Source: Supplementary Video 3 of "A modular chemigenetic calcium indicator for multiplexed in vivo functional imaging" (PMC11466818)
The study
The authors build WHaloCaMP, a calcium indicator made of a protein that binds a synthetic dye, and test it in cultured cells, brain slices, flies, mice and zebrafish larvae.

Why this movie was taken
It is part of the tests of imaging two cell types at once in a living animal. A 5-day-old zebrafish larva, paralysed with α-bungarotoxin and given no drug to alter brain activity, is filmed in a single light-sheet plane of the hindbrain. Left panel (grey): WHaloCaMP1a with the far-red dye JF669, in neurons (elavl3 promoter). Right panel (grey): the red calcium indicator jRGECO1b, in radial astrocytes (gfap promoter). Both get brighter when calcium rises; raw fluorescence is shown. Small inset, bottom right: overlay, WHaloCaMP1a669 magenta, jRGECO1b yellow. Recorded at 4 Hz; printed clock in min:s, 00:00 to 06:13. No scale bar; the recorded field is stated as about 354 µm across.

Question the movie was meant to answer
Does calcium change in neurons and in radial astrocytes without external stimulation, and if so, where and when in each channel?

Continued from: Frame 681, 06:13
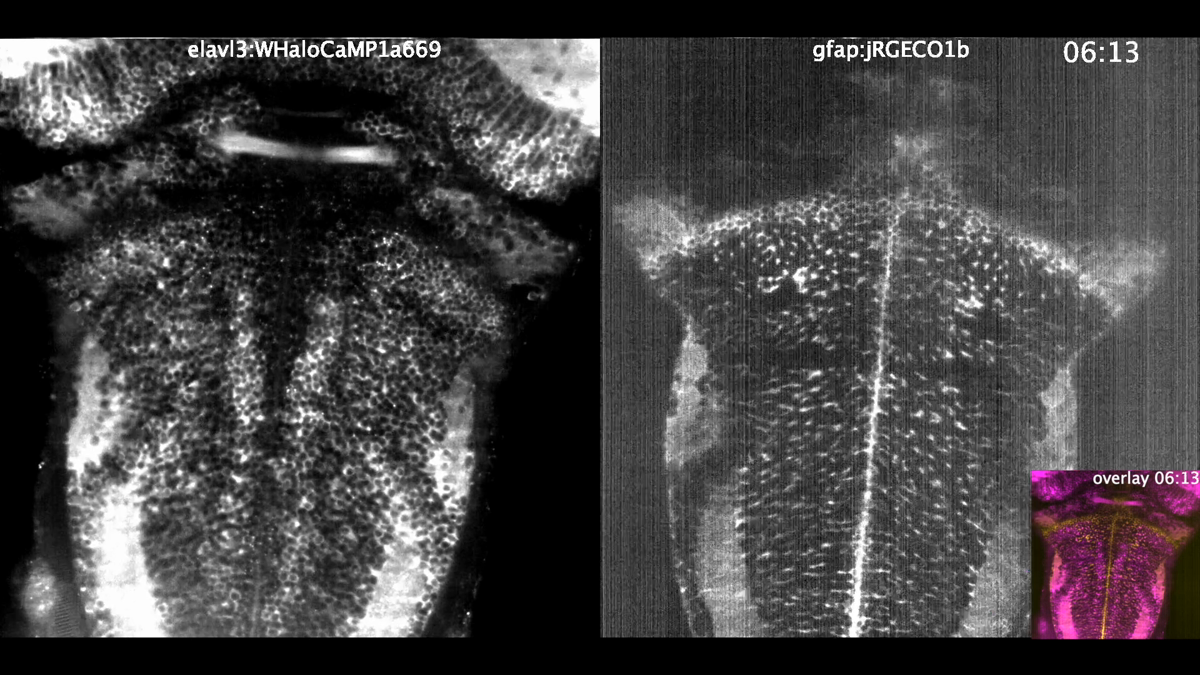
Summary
Two cell populations share this hindbrain. Neurons, read by WHaloCaMP1a669, let calcium in when they spike, giving brief transients. Radial astrocytes, read by jRGECO1b, reach from the midline through the tissue into the neuropil. In other larval zebrafish work, noradrenaline released during failed swimming drives a large astrocyte calcium rise through α1 receptors [PMC12265949].

From 00:00 to 06:13 both populations were active. In the first 25 s the lateral neuropil on both sides rose in neurons (about 00:04-00:11) and then in astrocytes (peak 00:13-00:16). Afterwards neurons fired in small groups, notably the paired paramedian columns, one side at a time. Astrocytes signalled mostly one process or cell at a time for a few seconds, with a second slow neuropil rise from about 03:20 to 04:20. No wave engaged the whole astrocyte network. Neuronal signal faded by about a fifth in the columns, probably by bleaching. The astrocyte seam and many processes brightened slowly, and slow focal drift could contribute to both.

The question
Yes, calcium changes in both cell types without programmed stimulation. In neurons, one column peaks at about 00:10, 01:57, 02:13, 03:36, 04:14 and 05:05 and its partner at 02:02 and 03:44, each 7-11% up for several seconds. Other groups fire in the caudal hindbrain (00:21), rostrolateral hindbrain (02:54) and tectum (02:16, around 05:29), and a mirrored pair of neurons fires jointly at 01:41, 03:56 and 05:46.

In astrocytes, most events lie in caudal processes between midline and lateral neuropil. They last typically about 5 s and some more than double the signal. Clear examples are a seam soma with its process (00:30), single processes (01:44, 02:45, 04:17, 05:25), seam spots (02:33, 03:37, 05:04) and a cell body at the rostral margin (04:52). They exceed fluctuations outside the brain and spare their neighbours, so noise or focus is a poor explanation. By contrast, the companion 4-AP recording shows large shared astrocyte rises, which this fish never approached. Transients of about a second or less may still be missed, and this is one animal and one plane. The early neuropil rise could be a response to light onset.

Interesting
The columns look like the turning circuit of the rostral hindbrain (ARTR, or hindbrain oscillator), which in other larvae alternates spontaneously and predicts turn or gaze direction [PMC4841782; PMC5608914]. Location and one-sided firing support this, although these bursts are shorter and more irregular than a regular oscillation. Fictive motor-nerve or eye recording would test whether each burst goes with a turn toward that side.

The astrocyte neuropil rose after the neurons at the start, yet around 03:20-04:20 it rose with no matching neuronal rise. Perhaps two routes exist, local synaptic drive and a neuromodulator. I am unsure; a noradrenaline sensor with an α1-receptor blocker would separate them.

Astrocyte events were frequent caudally and rare rostrally, and some processes fired repeatedly, as one beside the seam did at 00:30, 04:04 and 04:54. Rostral processes appear mainly as dots and caudal ones as mediolateral streaks, so part of the difference may be how much of each process lies in the plane. Volumetric imaging would tell.

Small ring-like jRGECO1b outlines line the rostral margin. One filled as a round body at 04:52, which favours at least some being gfap-expressing somata, perhaps progenitors, over processes wrapping neurons. Sparse membrane labelling with neuronal and proliferation markers would settle it.

